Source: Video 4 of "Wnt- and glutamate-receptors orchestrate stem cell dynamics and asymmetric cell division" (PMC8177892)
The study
The authors knock out Wnt co-receptors (Lrp5, Lrp6), β-catenin or glutamate receptor subunits in mouse embryonic stem cells (ESCs), film single cells, and test how they meet and respond to a local Wnt3a source. Cytonemes are thin signalling filopodia.

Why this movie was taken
It belongs to a set showing protrusions of single ESCs of different genotypes. These ESCs lack both Lrp5 and Lrp6 (double knockout, clones #1 and #2). CellMask Deep Red labels the plasma membrane; shown in inverted greyscale, so stain is dark on a pale background. Spinning disk confocal, 40x air objective, one image every 10 s for 10 min, about 4 h after seeding. Clock in min:s; scale bar 10 µm. Yellow boxes mark magnified, contrast-enhanced regions. The first frame is a whole-cell view; the last is a close-up without clock or scale bar, so the file seems to show several sequences in turn. Which clone is in each sequence is not known from the two frames.

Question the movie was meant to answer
What do the protrusions of ESCs without Lrp5 and Lrp6 look like, and how do they behave over minutes?

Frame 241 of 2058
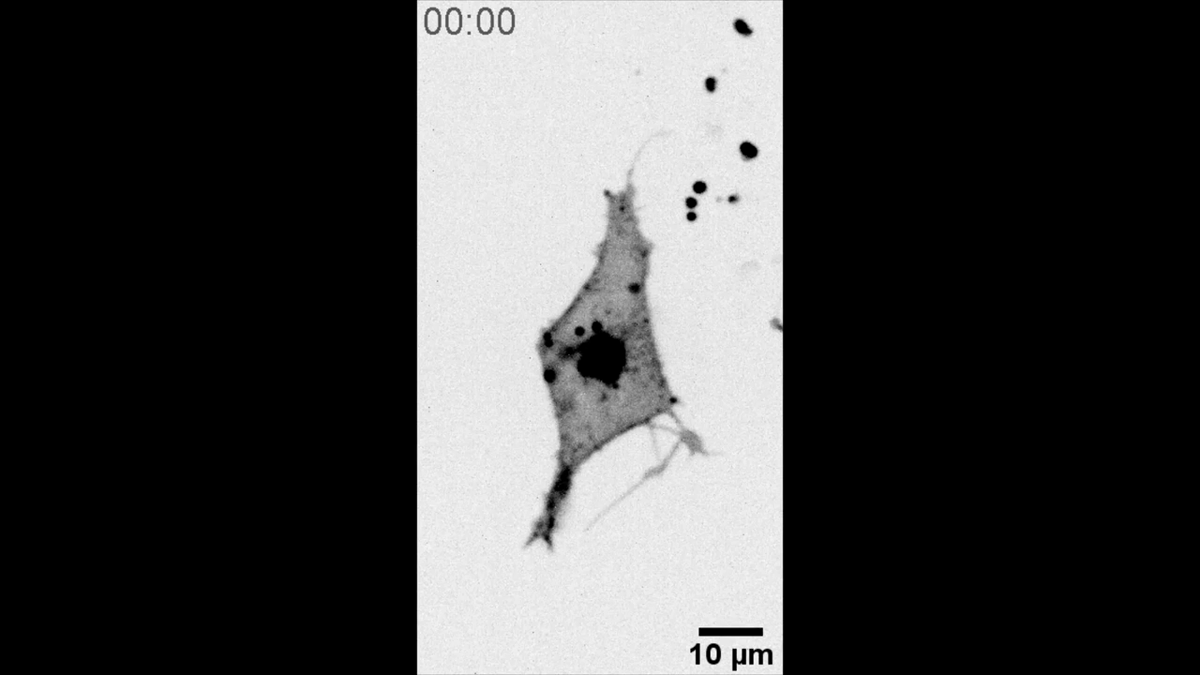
A single mouse embryonic stem cell from clone #1 sits without neighbours, spread and anchored about 4 h after seeding. ESCs normally probe their surroundings with actin-based filopodia. Some, called cytonemes, can contact a localised Wnt source, where Wnt3a binds Frizzled and the co-receptors Lrp5/6 to stabilise β-catenin. This cell lacks both co-receptors, so the sequence asks whether it still builds such protrusions and how they move over ten minutes; no Wnt source is identified here.

The cell does carry thin protrusions at this moment, so losing Lrp5/6 has not abolished them. It is stretched to nearly 60 µm, with inward-curving edges between pointed corners, as expected if cortical actomyosin pulls between adhesions. One tapered end bears a fine, curved process roughly 12 µm long; the opposite end is a thicker, membrane-rich arm with a forked tip. From a third corner comes a branched network of thin processes with a small flattened swelling, perhaps a spreading tip or a retraction fibre left as the edge withdrew; a still image cannot distinguish these. CellMask also fills a dense central mass and scattered puncta, probably endocytosed membrane near the nucleus. The stained bodies outside are probably shed vesicles or debris.

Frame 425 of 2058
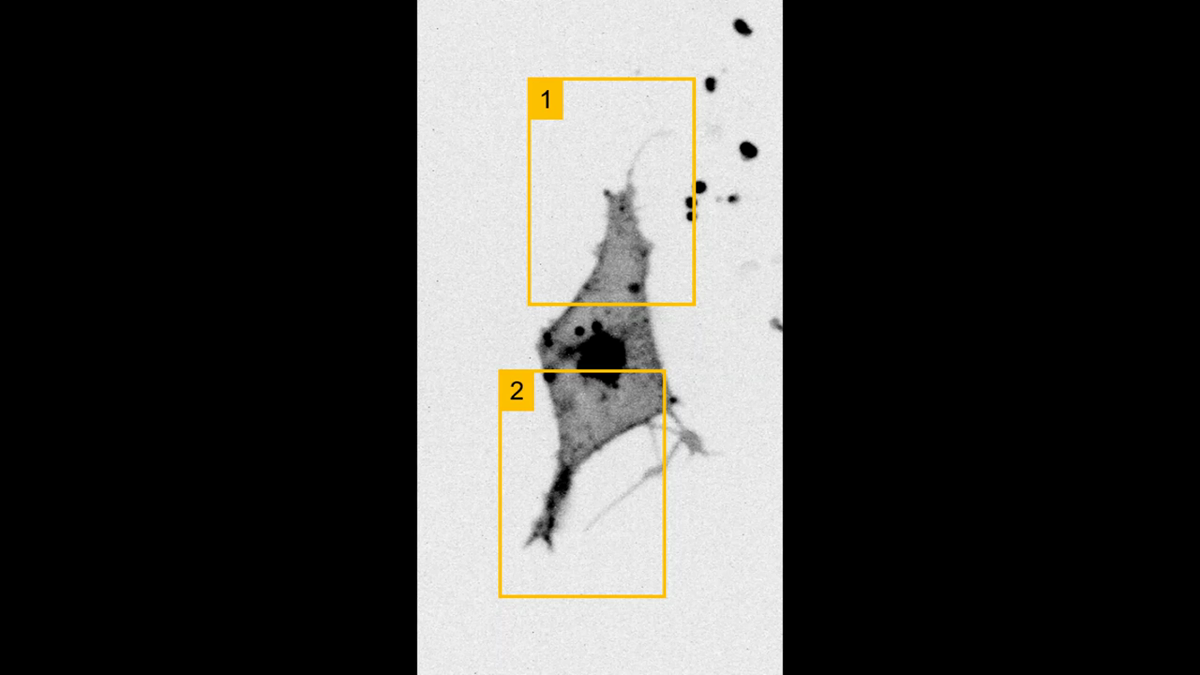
Over ten minutes this Lrp5/6-deficient cell holds its body in place while continually rebuilding its edge, so protrusions turn over without either co-receptor. The fine curved process straightens, shortens and is gone by about 01:40, and its corner then carries forked filopodia. The branched network keeps its swelling to about 02:10, collapses to a hanging strand and one long process by 02:40–03:30, to the strand alone by 04:00, and is gone by about 06:20. The cell corner beside it retreats only about 3 µm, far less than the network's reach, so most of these were probably protrusions being taken back and not fibres left by a withdrawing edge. The thick arm fans out within the first 10 s and sends fine filopodia from its foot around 02:00–03:00, then narrows to a fork. A quiet side corner sprouts fine processes from about 04:30 that lengthen by 08:20. In the last minute sheets appear at the tapered end and beside the arm.

Local shifts between actin assembly and actomyosin pulling probably drive this, with stable adhesions holding the corners. Stained puncta move and the central mass becomes lobed, at times sending out slender fingers, consistent with endocytic traffic. The present view is the starting image again, so the old processes have not regrown.

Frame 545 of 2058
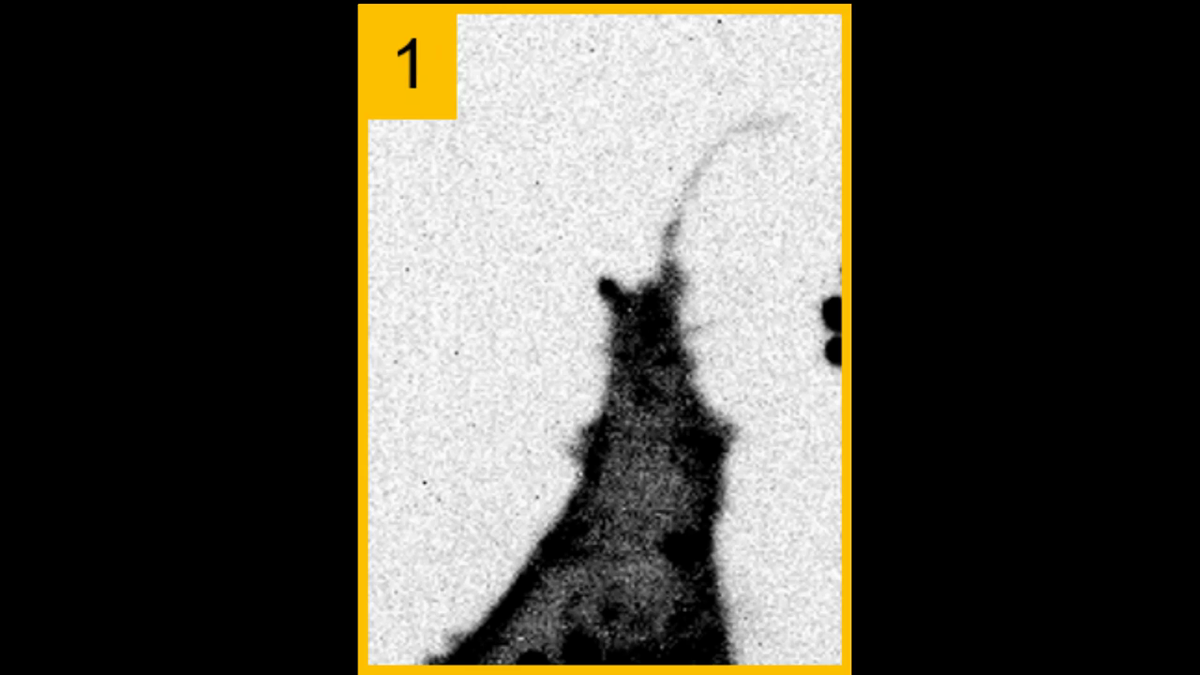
No time passes for the cell here: the same starting moment is enlarged at the tapered end, which will later lose its long process. The enlargement shows that this Lrp5/6-deficient cell makes several kinds of protrusion side by side. The curved process rises from a broad, membrane-rich base, has a small thickening just above it, then narrows and fades toward its tip. That is what a tapering filopodium would look like, with probably fewer actin filaments and less membrane per length further out, although a tip lifting out of focus would also fade. Its smooth bend suggests that it is not pulled taut between two anchors, so it may be loosely attached along its length or free.

The neighbouring corner carries a short, blunt, densely stained stub, and a hair-fine filopodium and small spikes project from the flanks. Actin assembly therefore probably starts at many sites along this edge. The darker cell body reflects enhanced contrast, not added membrane.

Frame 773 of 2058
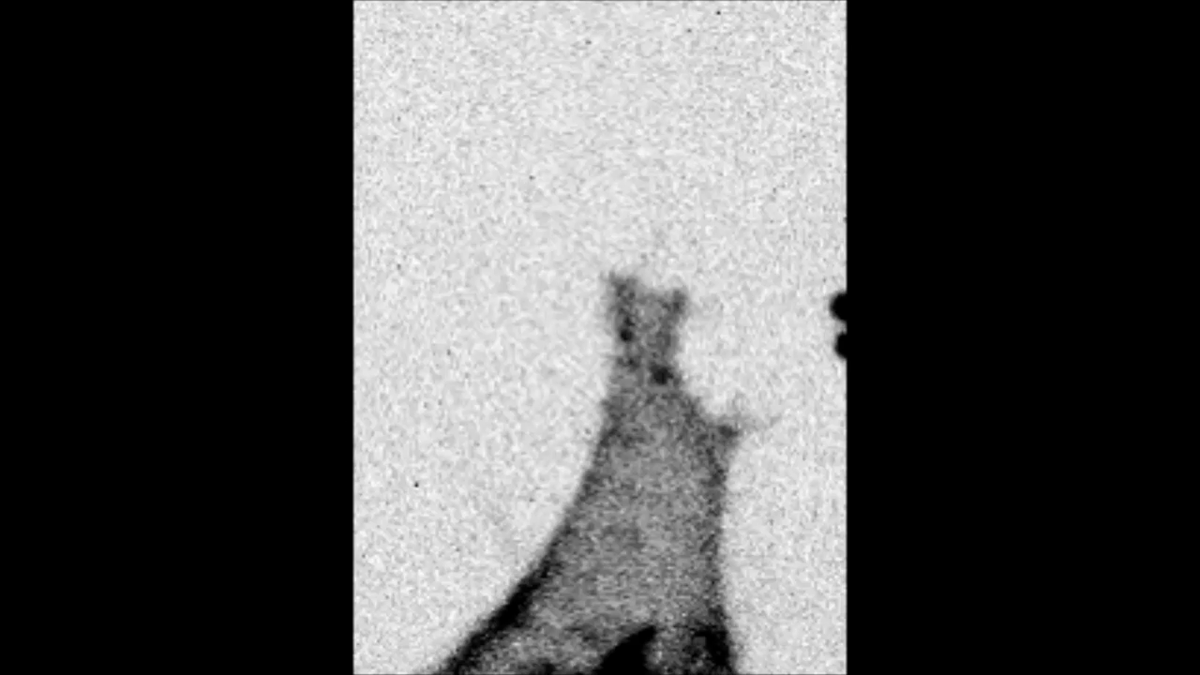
The cell replaces protrusions at the same corners instead of keeping one, so filopodial initiation and withdrawal both continue without Lrp5/6. The long process swings its bend to the opposite side within 10 s and back by about 20 s, then straightens, shortens and is gone by about 01:40. That whip-like motion supports the earlier guess that it was free along most of its length. The blunt stub beside it sends out a fine sideways filopodium that sweeps backward before disappearing. The two corners then become a pair of upward horns, each tipped by a filopodium of about 5 µm around three minutes. They shorten, one issuing a thin lateral filopodium for more than a minute, and that same horn extends again at about 08:00–08:50. Late on, the side corner below grows a faint process, and a pale web starts to fill the gap between the horns.

The tip and side corner barely shift, but the edge between them curves further inward, consistent with contractile tension between anchored points. Actin assembly probably restarts at these anchored corners. Puncta appear in the neck, perhaps endosomes. Stain dims throughout in the cell and in the stained bodies outside it, probably bleaching, so very fine late filopodia could be missed.

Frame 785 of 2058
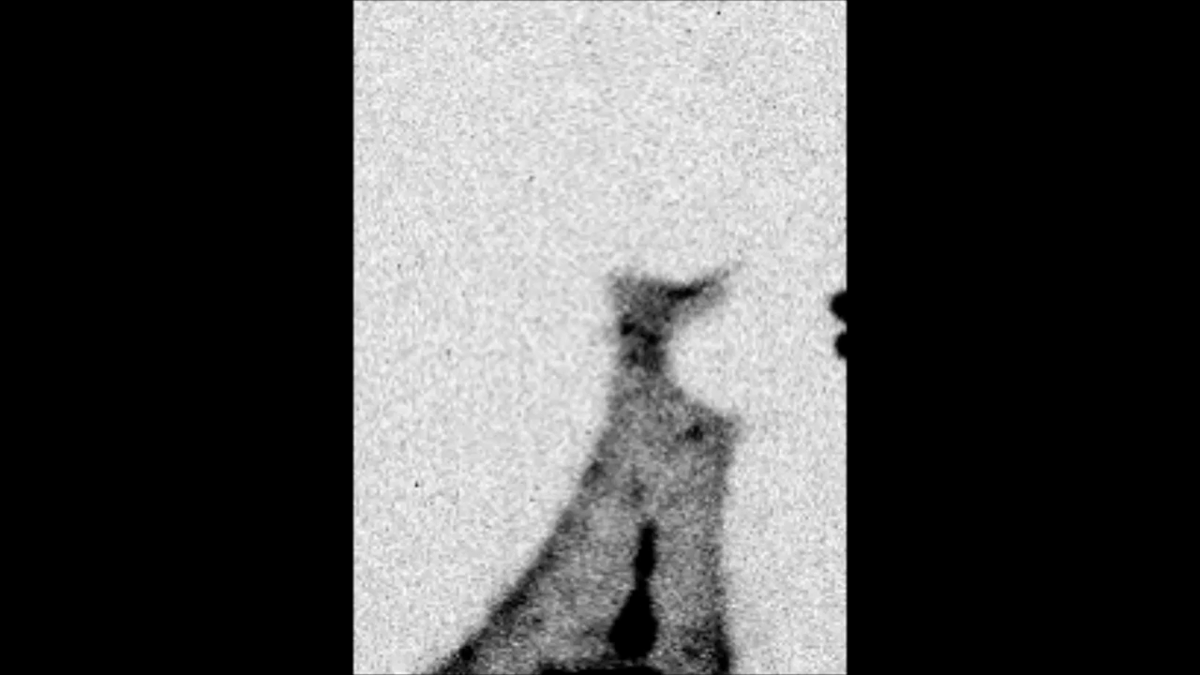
The cell switches its tip from two short horns to a broad, sheet-like protrusion, so without Lrp5/6 it can still make lamellipodium-like sheets as well as filopodia. This takes only about 40 s. One horn first extends sideways, then a faint, ragged veil spreads across the gap between the two and beyond the extended horn. The veil's front then condenses into a dense, pointed ridge. Branched actin probably pushed the sheet out, and its edge then folded up as a ruffle, stacking membrane and so stain; actin bundling along the edge could add to this. The faint process at the side corner is lost meanwhile, and the neck narrows.

Inside, the central mass sends a slender finger toward the tip, which then shortens, thickens and becomes beaded. This is probably an endosomal membrane tubule pulled along microtubules by motors and then recoiling, although a fold of the upper cell surface could look similar. Whether it supplies membrane to the tip cannot be told.

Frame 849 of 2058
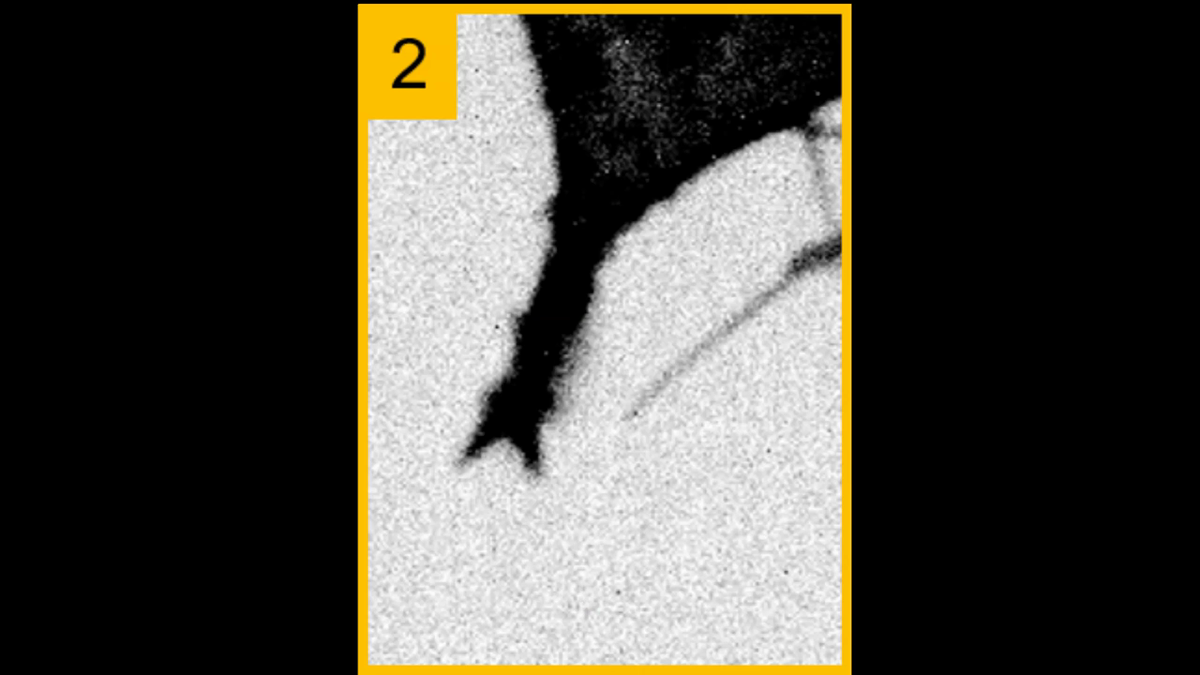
No time passes for the cell: its starting moment is now enlarged at the opposite end, where two very different protrusions lie close together. The thick arm is a broad extension of the cell body that splits into two short, tapering prongs. In the whole-cell view it stains more densely and patchily than the body, so it probably contains folded or tightly packed membrane. The soft fringe along one flank may be a thin sheet or membrane out of focus.

The neighbouring process, over 10 µm long, belongs to the branched network. It runs from a thickened junction, tied to the cell corner by a finer strand, and fades toward a tip that reaches no visible partner. The junction could be a branching point of an actin-based protrusion, or a remnant of a sheet that collapsed into strands. Its near-straight course suggests tension or contact with the substrate. This Lrp5/6-deficient cell can therefore support long, branched processes, but their form alone does not show whether they are signalling cytonemes.

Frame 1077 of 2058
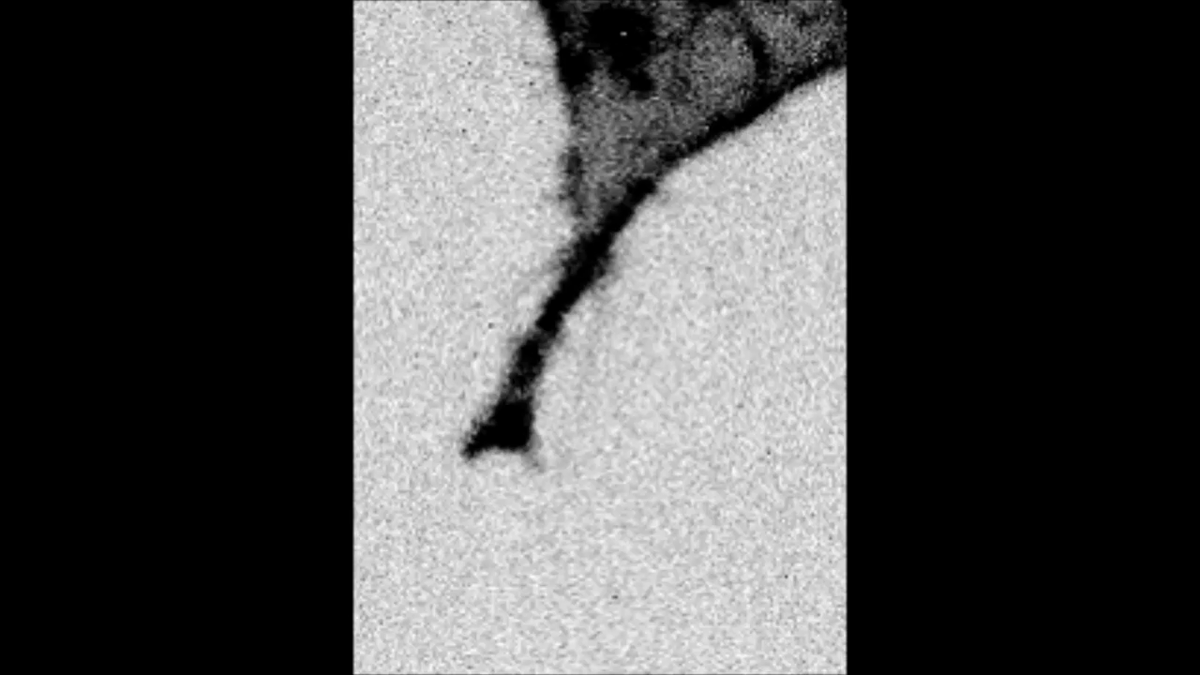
The Lrp5/6-deficient cell takes back its branched network and slims the thick arm while keeping the arm's foot in place. Within 10 s the arm splays into several tapering prongs and a side sheet, probably a burst of actin assembly at its tip. The long neighbouring process, which earlier reached nothing, now meets an outer prong. Its meeting point then travels about 8 µm up the arm to the neck over some two and a half minutes, as the prongs withdraw and its thick junction collapses. The process swings in beside the body edge and is gone by about 04:00. A tip that stays with a moving, retracting arm for minutes suggests real contact between two parts of the same cell, although simple crossing at different heights could look alike.

The foot extends long, fine filopodia for about a minute, then becomes a compact fork. Nearby, the body edge and shaft keep making and losing small filopodia and transient dense bulges, perhaps ruffles, before the edge smooths. Near the network's corner it retreats about 3 µm, so some withdrawal does accompany loss of the network. The thin shaft ending in a fixed foot fits contractile pulling against an adhesion. Puncta emerge as overall body stain fades, probably through bleaching.

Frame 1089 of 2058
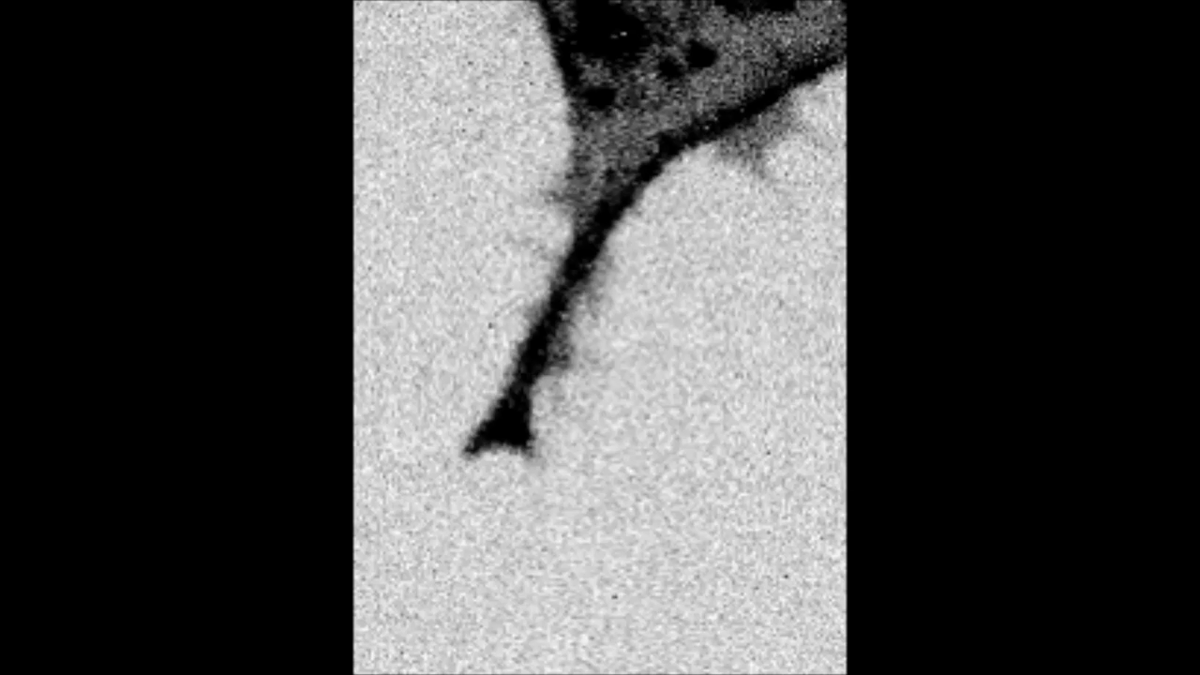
The Lrp5/6-deficient cell reopens protrusion along an edge it had just smoothed, so that withdrawal was a pause, not an end to activity. On the body flank beside the arm, a single fine spike appears first. Within a few images a pale veil spreads around it and carries pointed processes at its margin. The veil stains far less than the dense cell edge behind it, as expected of a thin lamellipodium-like sheet in front of a thicker, steep-sided body. Actin bundles may have formed first, with branched actin then filling in between them, though a faint early sheet could have been missed.

The opposite side of the neck puts out a smaller ruffled fringe that shrinks back to a short spike, and hair-fine filopodia and a soft fringe then appear along the shaft. Meanwhile the shaft straightens while its forked foot stays put, which supports tension against an adhesion. Dense puncta appear nearer the neck, probably moving endosomes.

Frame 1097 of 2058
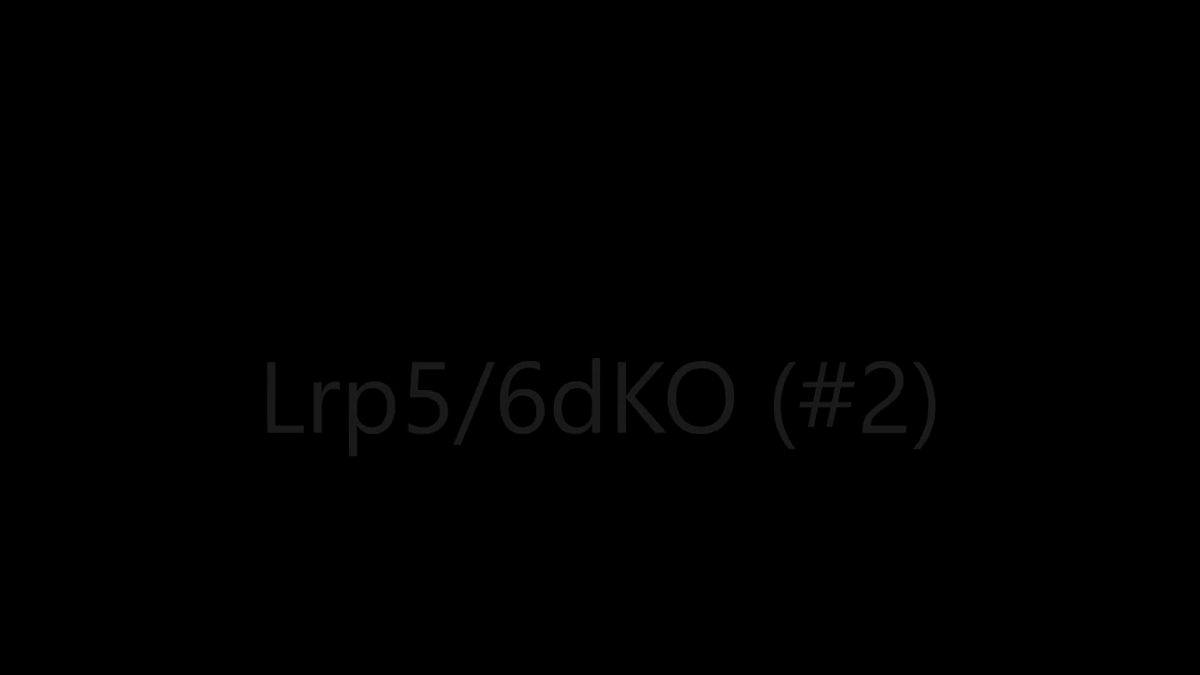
No cell is shown at this moment: the film leaves the clone #1 Lrp5/6-deficient cell and announces clone #2. The first cell's last view left it still active, with a thin sheet and fine processes on the body flank and a forked foot still in place at the end of the taut arm.

A second knockout clone matters because each clone grows from a single edited cell and can carry its own off-target mutations or chance differences in adhesion and cytoskeleton. If a clone #2 cell also replaces filopodia and sheets at anchored corners within minutes, those abilities are more likely to be compatible with losing both co-receptors than a quirk of one line. A difference would be harder to read, since individual ESCs also vary and one cell per clone cannot separate the two.

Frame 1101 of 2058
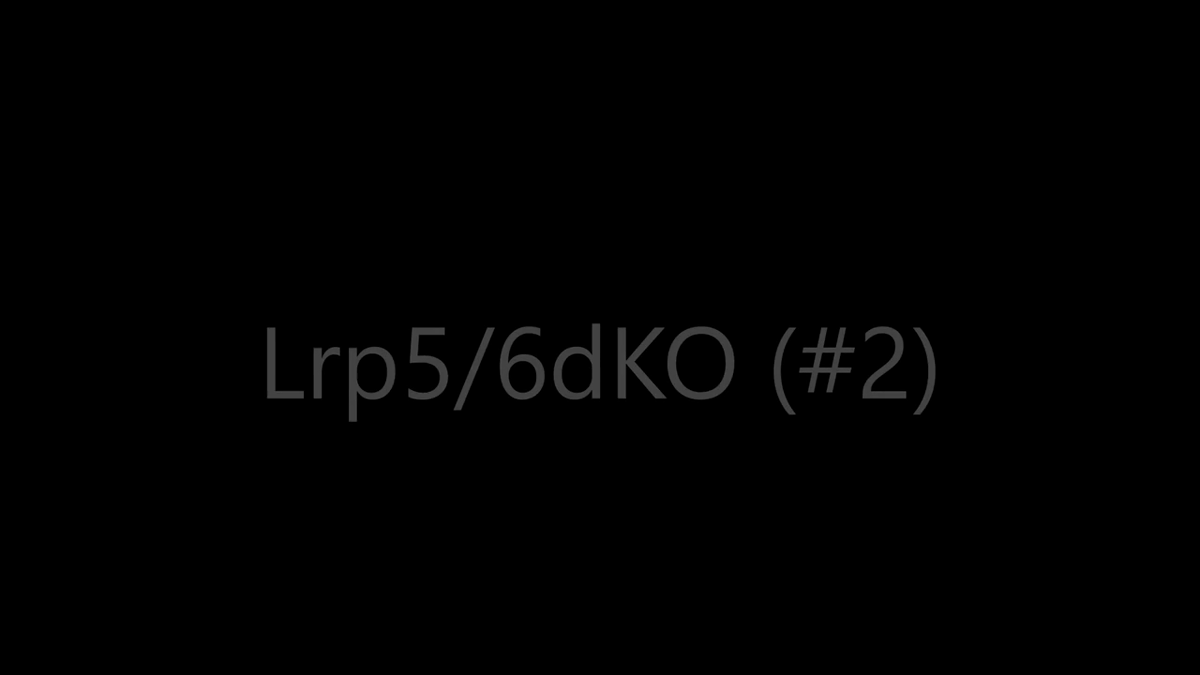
No cell is shown yet: the title for the second Lrp5/6 double-knockout clone is still coming up, so nothing new can be said about protrusions, and no biological time can be counted across this gap.

The next cell will be a separate individual, so its starting shape will not continue from the first cell's. The useful comparison is therefore of behaviour: whether its filopodia also come and go within minutes, whether it also makes thin sheets, and whether its anchored ends stay put while the edge between them is remodelled.

